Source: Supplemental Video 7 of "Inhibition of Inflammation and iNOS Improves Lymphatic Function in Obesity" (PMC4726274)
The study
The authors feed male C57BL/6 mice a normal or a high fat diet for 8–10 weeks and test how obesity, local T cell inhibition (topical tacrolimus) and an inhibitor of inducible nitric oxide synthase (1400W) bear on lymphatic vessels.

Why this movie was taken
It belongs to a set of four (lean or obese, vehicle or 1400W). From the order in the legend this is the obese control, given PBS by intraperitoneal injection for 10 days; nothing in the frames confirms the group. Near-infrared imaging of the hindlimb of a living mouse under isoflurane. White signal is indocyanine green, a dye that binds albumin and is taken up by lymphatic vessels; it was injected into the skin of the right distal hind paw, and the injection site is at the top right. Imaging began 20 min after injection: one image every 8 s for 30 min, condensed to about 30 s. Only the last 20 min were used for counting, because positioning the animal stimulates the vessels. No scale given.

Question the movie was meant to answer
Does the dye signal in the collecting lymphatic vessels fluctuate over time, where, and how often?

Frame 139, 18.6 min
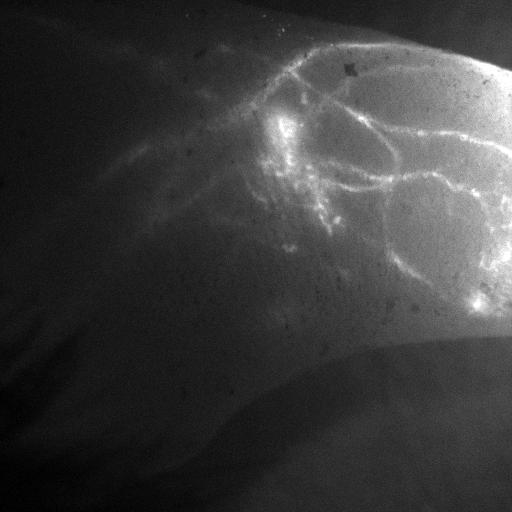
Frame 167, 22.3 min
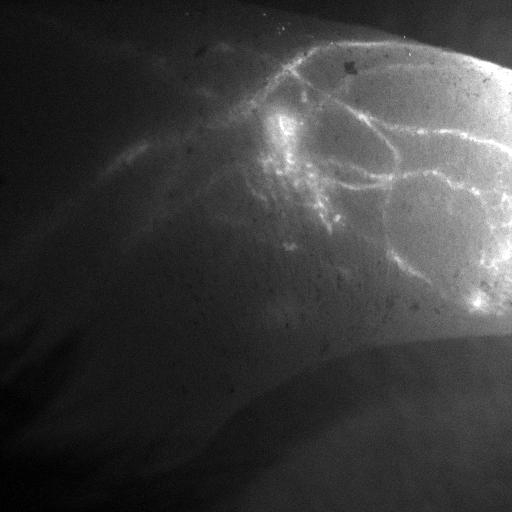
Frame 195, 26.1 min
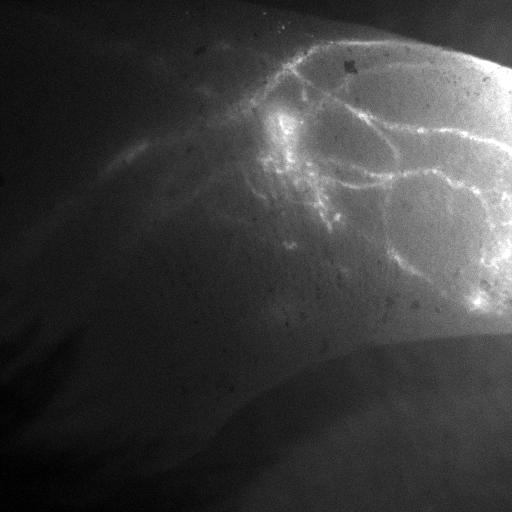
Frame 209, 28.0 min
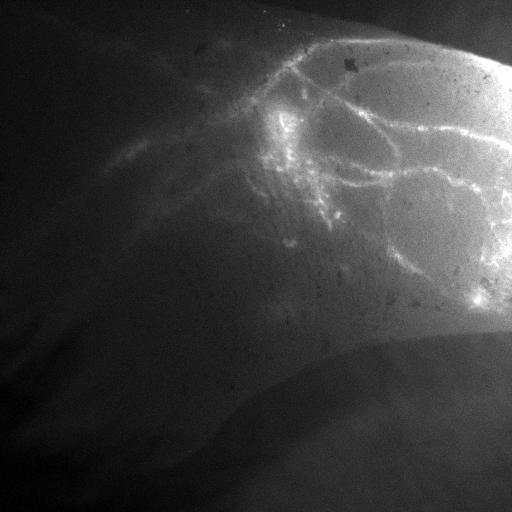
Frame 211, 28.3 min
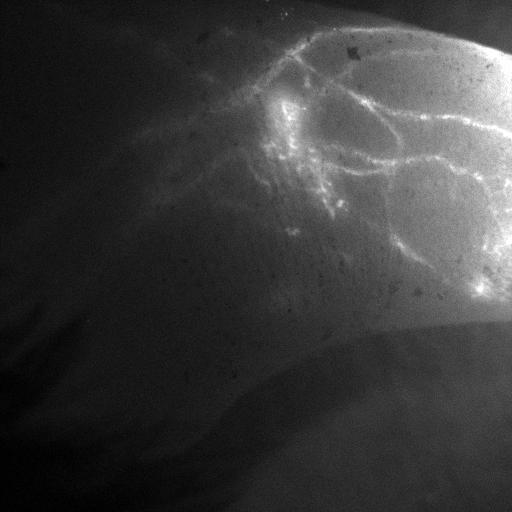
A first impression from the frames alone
The two outflow vessels may be loosely coupled, with the collector skipping one beat. My notes treated these vessels as having separate pacemakers, but the listed times suggest an order. Dips in the parallel vessel at 19.0, 21.1, 22.5, 25.7 and 27.0 min each precede a collector stroke (19.6, 21.4, 22.9, 26.2, 27.7) by about 0.3 to 0.7 min. The dip at 24.0 has no collector stroke after it, and this falls within the collector's long pause. That pause (22.9 to 26.2) is about twice the usual 1.5 min interval, as one dropped beat would give. Inference: a shared inflow, pressure or electrical influence paces both, and sometimes fails to trigger the collector. Earlier cycles (12.5 against 12.4, 14.0 against 14.1) have a different lag, so coupling would have to develop or drift. Two independent rhythms of similar period could also keep this order for a few cycles.

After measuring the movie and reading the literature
Two leg lymph vessels: no proven coupling
In one mouse's hindlimb two neighbouring lymph vessels each pump, and the few minutes in which one seems to follow the other are no more orderly than chance can give, though the movie is too short to rule out a brief link.

Collecting lymphatic vessels pump by rhythmic contraction, and each can set its own rhythm. The question is whether two collectors in this hindlimb share a beat, the fainter one leading and the brighter one sometimes missing its turn.

One limit comes first. If the vessels were linked only in the last part of the movie, this test would notice it just 9–20% of the time; a constant loose link, 57%. The result speaks against strong, constant coupling and cannot exclude a brief one.

The beats are real. After drift correction and local background subtraction, the collector empties 14 times between frames 67 and 223, and the parallel vessel dips 20 times, less deeply but above noise. Maps of the change at each beat show two separate vessels. The reader's late times are correct, including lags of 2–5 frames and the 25-frame pause. But dips at 151 and 214 were left out. With them, 5 of 8 dips from frame 142 on are followed by a stroke within five frames, and three are not. A further dip at 210 is leg movement.

Coupling is not shown. Across 13 testable strokes, the collector fires at almost any phase of the parallel cycle (R = 0.08, p = 0.95). Overall, 7 of 17 dips are followed at 2–5 frames, against 6 by chance. The five-stroke run behind the idea is fairly tight, yet shuffled rhythms often hold one as good (p = 0.47 for phase, 0.32 for lag). On the other side, the late count is 5 of 7 against 2 by chance (p = 0.057), with window and lag chosen afterwards, and dropping shallow dips raises R to 0.44 (p = 0.17). Two parts of the collector itself pass the test (R = 0.80, p = 0.001). No upstream site was found to lead both vessels, though that test is weak. One pause cannot prove a dropped beat.

Sister movies do not help the claim: 0 of 3 testable movies show robust coupling. Video 6 shows none. Video 1 has a weak preference (p down to 0.026, uncorrected) that is absent in the last 20 minutes. Video 5 gives p = 0.11.

The source paper reports frequency and single traces in Figs 4e,f and 8e,f; I found nothing on timing between vessels. The nearest work, PMC3744037, measured two parallel rat-tail collectors with different packet frequencies. Models allow local synchronisation (PMC5147819).

Two separate, irregular pumps is the best reading for this one animal. It is an inference: no vessel was perturbed, and mechanism is untested.

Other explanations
1. Late-onset or intermittent coupling, parallel vessel leading (about 20%). For: five lags of 2–5 frames. Against: 3 of 8 dips from 142 on are not followed; no significance after window selection. Not excluded, given 9–20% power.
2. Shared upstream inflow (part of rival 1). Tested in a check at seven sites upstream or at the collector's start: none leads both vessels. The p-values have a floor near 0.068, which the control vessels also only reach, so the test is weak. Two sites reach that floor: (482,205) falls 2 frames after parallel dips, so it follows them; the collector start rises at lag 0 with collector strokes. In a check the arc at (350,190) empties 1–2 frames after parallel beats, which suggested a vessel in series, but a check does not confirm this (p = 0.69).
3. One dropped collector beat (not separable): 25 frames is about twice 12, but it is one pause. About 2.7 parallel dips are expected in any 25 frames; 179 and 192 are ordinary.
4. Movement or illumination (about 5%): explains frame 210 only. Coincident events at 67 and 79 also show in the outer vessel and could be a whole-vessel stroke or a twitch.
5. ROI cross-talk (under 5%): vessels are separate in the event maps, with opposite signs.

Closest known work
Nearest: PMC3744037 (passages read). NIR imaging of two parallel collectors in the rat tail, measured separately; the dominant and non-dominant vessels differ in packet frequency. Same: side-by-side collectors pumping differently. Differs: rat tail; no beat-to-beat phase in the passages read. Left as new: only an inconclusive phase test in one mouse limb.
PMC5147819 (passages read): model in which segments contract independently and can synchronise to weak periodic input, including at half or double its frequency. Differs: theory.
PMC4742072 (passages read): network model; cites over 80% coordination of adjacent lymphangions along a vessel. Differs: series and branches.
PMC5935665 (passages read): three collecting systems in mouse hindlimb; anatomy.
PMC9982568 (passages read): paired rat hindlimb vessels; no phase test seen.
PMC13568506 (passages read): left against right limb.
PMC6456495 (abstract only): entrainment to oscillatory flow, rat thoracic duct.

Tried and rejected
- Cross-correlation with circular shifts: whole run peaks at 0.22, about equal at lags −6 and +4. Late window 0.49 at +4. A single-lag comparison gives 0.007 and 0.014; scanning lags gives 0.16 and 0.33.
- Detection thresholds varied: main whole-run p 0.13–0.96, late p 0.35–0.77.
- Shallow dips removed: R 0.44, p 0.17.
- Control on two parts of the parallel vessel was weaker (R 0.26, p 0.043), as one segment's detection missed shallow dips.
- Shared upstream driver: event maps, traces and shifted-event test; none found, test weak.
- Video 1: one-direction p as low as 0.026–0.03, uncorrected; threshold-dependent and absent in the last 20 min.
- Video 5: event detection failed; flicker-regressed correlation peaks at 0.26 and −0.25, scanned p 0.11.
- Late-only power simulation: 9% (scanned phase), 15% (scanned lag), 20% (fixed window).

